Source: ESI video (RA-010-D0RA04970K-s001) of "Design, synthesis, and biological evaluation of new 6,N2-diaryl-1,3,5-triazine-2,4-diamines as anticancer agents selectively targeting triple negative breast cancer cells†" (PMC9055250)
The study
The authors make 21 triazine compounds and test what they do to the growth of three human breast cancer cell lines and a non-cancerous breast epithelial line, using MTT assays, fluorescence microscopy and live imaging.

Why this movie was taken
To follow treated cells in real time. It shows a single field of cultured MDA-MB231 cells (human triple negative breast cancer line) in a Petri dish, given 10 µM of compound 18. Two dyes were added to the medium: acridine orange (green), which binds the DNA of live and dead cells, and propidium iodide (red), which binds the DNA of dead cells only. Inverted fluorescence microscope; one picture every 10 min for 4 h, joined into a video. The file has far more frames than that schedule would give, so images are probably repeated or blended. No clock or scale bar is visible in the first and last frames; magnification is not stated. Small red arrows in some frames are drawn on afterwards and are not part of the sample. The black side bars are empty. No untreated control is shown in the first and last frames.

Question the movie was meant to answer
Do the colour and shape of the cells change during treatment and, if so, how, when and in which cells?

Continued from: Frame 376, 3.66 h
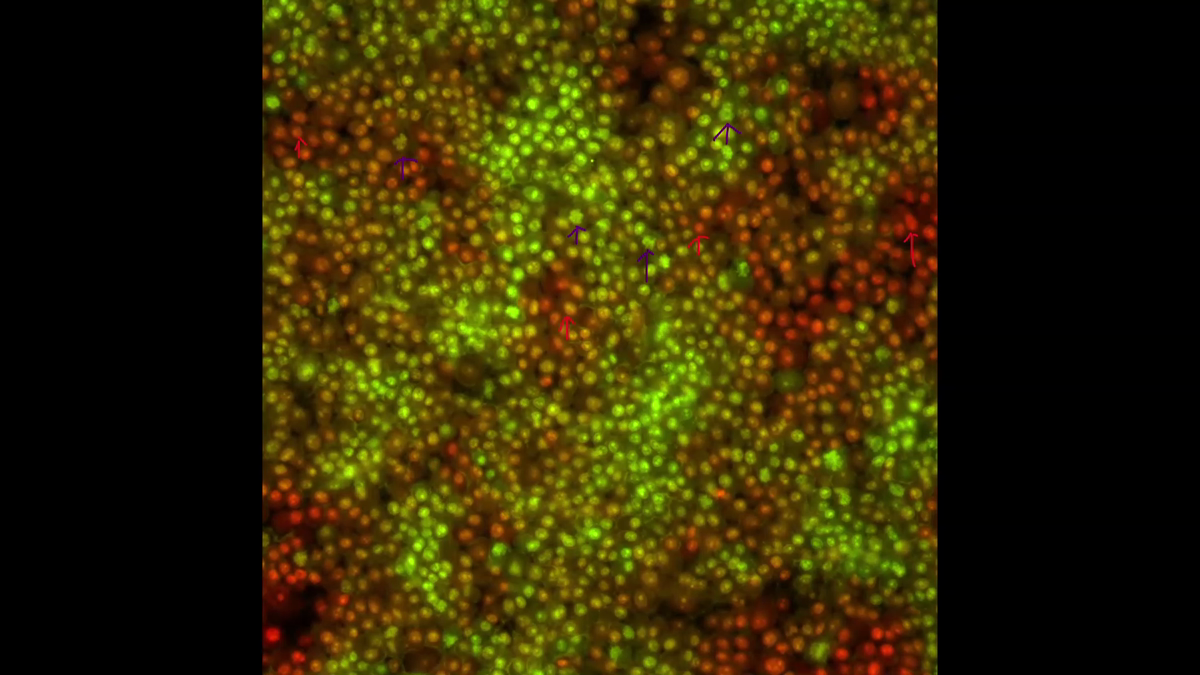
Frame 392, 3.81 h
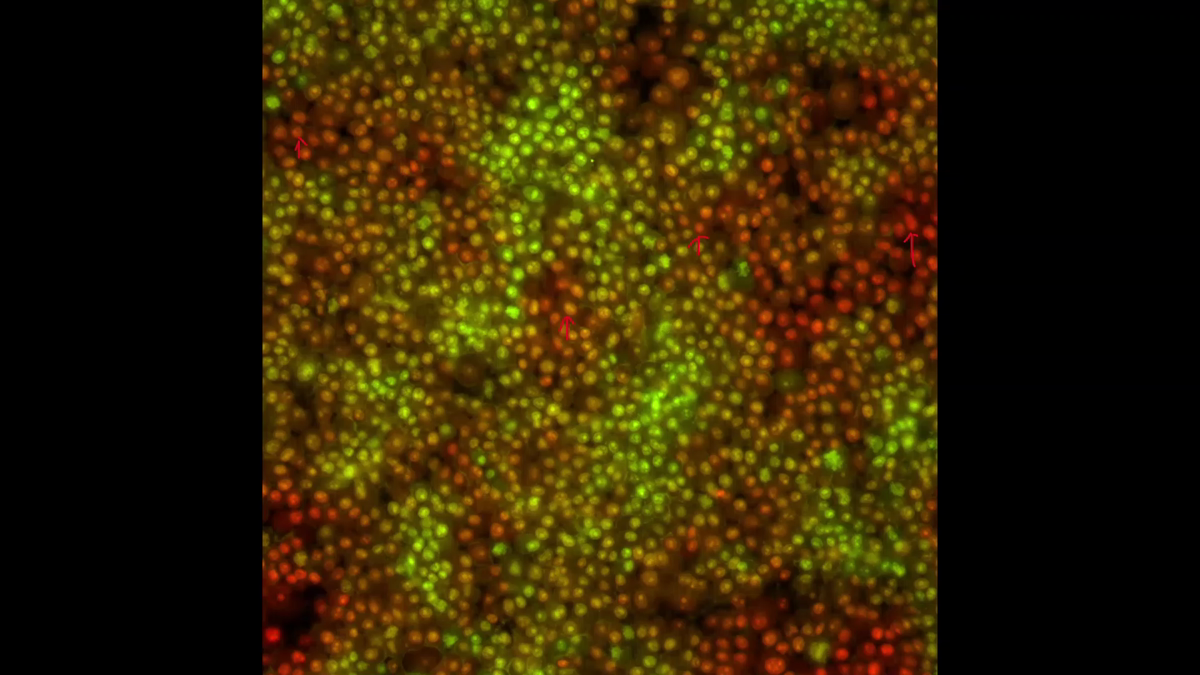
Membrane failure is still gaining ground: nuclei standing out with propidium iodide rise from about 57% to 68%, in steps near 3.67 and 3.81 h with a smaller one between, and the median nucleus gains about a fifth. Entry is now reaching the less affected parts of the sheet, including the margins of the central and upper clumps and, weakly, the large pale cell below the thinned right-hand area. Acridine orange falls by about a tenth at the same time.

The two signals have thus moved in opposite directions, one rising as the other falls. Because acridine orange also contributes to the long-wavelength display, its fall offsets the propidium iodide gain and makes the total look level. Opposite changes fit leaking membranes, with propidium iodide quenching acridine orange as it enters (PMC13326011); bleaching may contribute but would not raise propidium iodide.

With their arrows gone, the rosette-like nuclei above the centre and near the lower-right clump still hold their form without dividing or visibly fragmenting, and remain among the less labelled nuclei.

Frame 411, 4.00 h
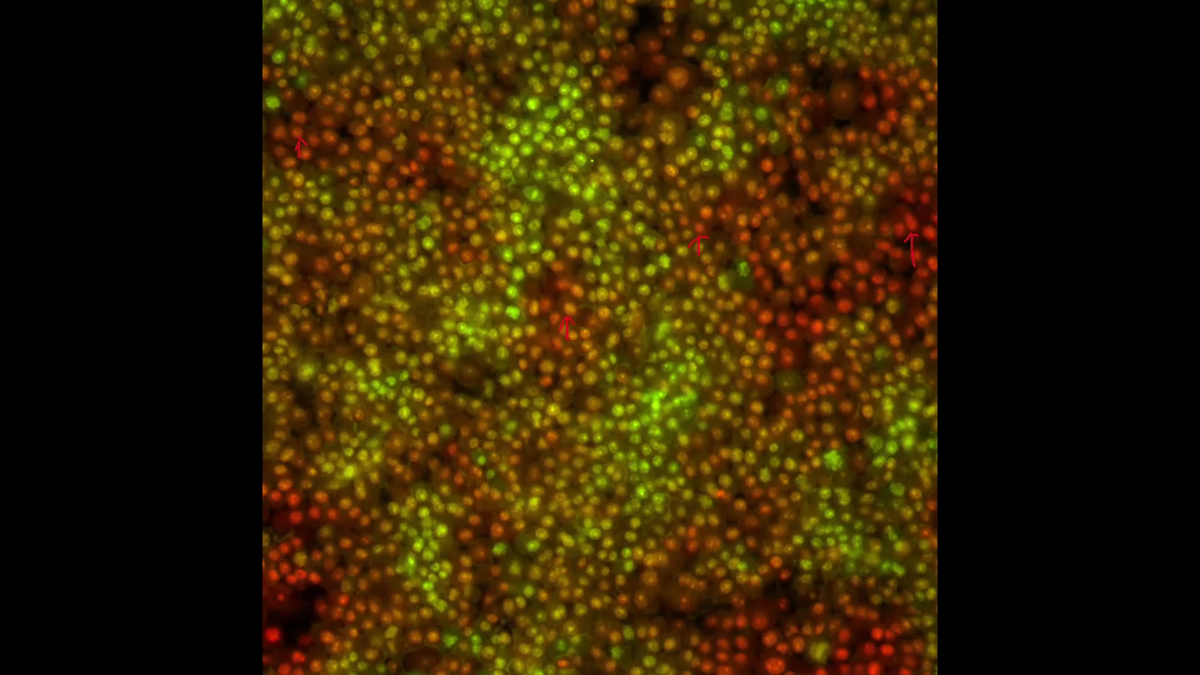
The cells finish the four hours with one more step near 3.96 h: acridine orange falls slightly and nuclei standing out with propidium iodide reach about 72%, many of them only weakly labelled. Several condensed-chromatin nuclei, including the rosettes above the centre and near the lower-right clump, remain whole and undivided.

Across the movie, injury runs in a consistent order. Cells bleb from the first minutes, lose acridine orange and swell into smooth, pale bodies, then admit propidium iodide. Entry starts near 1.2 h in sparse areas, and spreads without a plateau to most of the sheet by 4 h, clumps last. Nuclei become rounder but do not fragment or shrink markedly, and almost all stay in place. Blebbing, swelling and membrane failure with whole nuclei suggest an oncosis-like, necrotic death more than classical apoptosis. Acridine orange is itself a photosensitiser that kills other cancer cells under blue light (PMC5658329), so without an untreated, dyed and illuminated control compound 18 cannot be separated from dye, light or crowding effects.

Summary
Intact membranes exclude propidium iodide, while acridine orange enters living cells and binds DNA and RNA. At 0.00 h the near-confluent sheet has smooth outlines and excludes propidium iodide except in two conspicuous dead cells. Right after the first picture acridine orange jumps about 2.3-fold, through loading or a display change, and many cells grow round blebs, which persist and enlarge over the next hour and more. From about 0.8 h large cells in the lower-left gap lose acridine orange, and from about 1.2 h they admit propidium iodide. The same sequence then starts at separate foci, mostly in sparse areas, with cell bodies swelling into smooth, pale, rounded forms near 1.7 to 2.3 h, and reaches the packed clumps last.

Propidium iodide entry does not level off. Allowing for acridine orange's own constant share of the long-wavelength display, nuclei that stand out with propidium iodide rise from 0.3% in the first hour to about 6% at 2.05 h, 24% at 2.50 h, 46% at 3.23 h and 72% at 4.00 h. Falling acridine orange hides this gain in the combined picture. Nuclei stay whole and in place, though a swollen pale cell above the central clump vanishes at 3.08 h, and the first cells to leak in the lower-left gap later lose their dye-filled cytoplasm.

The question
Largely answered for this field. The dyes change from acridine orange alone to mixed or mainly propidium iodide, first in sparse cells near 1.2 to 1.5 h and in most cells by 4 h. Neighbours differ, and many nuclei are only partly labelled, so the percentages count detectable entry, not proven deaths; a red shift of acridine orange itself could add a little.

Shape changes too: blebs appear within the first step, cells later swell, and nuclei become rounder without marked shrinkage or fragmentation. This fits an oncosis-like, necrotic death better than classical apoptosis, which would shrink cells and break up nuclei. What caused it is not answered. There is no untreated control, and acridine orange under blue light can itself kill cancer cells (PMC5658329), so compound 18 cannot be separated from dye or light toxicity.

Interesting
First, several nuclei with condensed chromatin, in rosettes or bars, are present at 0.00 h and the same cells are there, undivided, at 4.00 h; they admit propidium iodide late and weakly. Nuclei across the sheet also barely move. This suggests that mitosis and motility were halted early, and argues against condensation starting during filming. I am fairly sure of the persistence, not of its cause. Histone H2B imaging with phospho-histone H3 and cleaved caspase-3 staining would test it.

Second, membrane failure is clustered and starts in sparse areas; the more crowded a nucleus is, the later it tends to take up propidium iodide. Crowding may protect cells or limit their exposure to compound, dye or light, or injured cells may affect neighbours. I am sure of the pattern, less of its cause. Patterned cell densities and an untreated control would help.

Third, acridine orange usually falls before propidium iodide appears in the same nucleus, by about 0.3 h in the typical case, and the two times rise together across the sheet. Nuclei still excluding propidium iodide keep about four-fifths or more of their acridine orange, those admitting it about two-fifths. Failing dye retention followed by leakage, with propidium iodide quenching acridine orange (PMC13326011), explains this better than bleaching, which should be uniform. My confidence is moderate, because saturation blurs the start of the fall. Reduced light, separate unsaturated channels, and independent mitochondrial and membrane-integrity dyes would distinguish them.

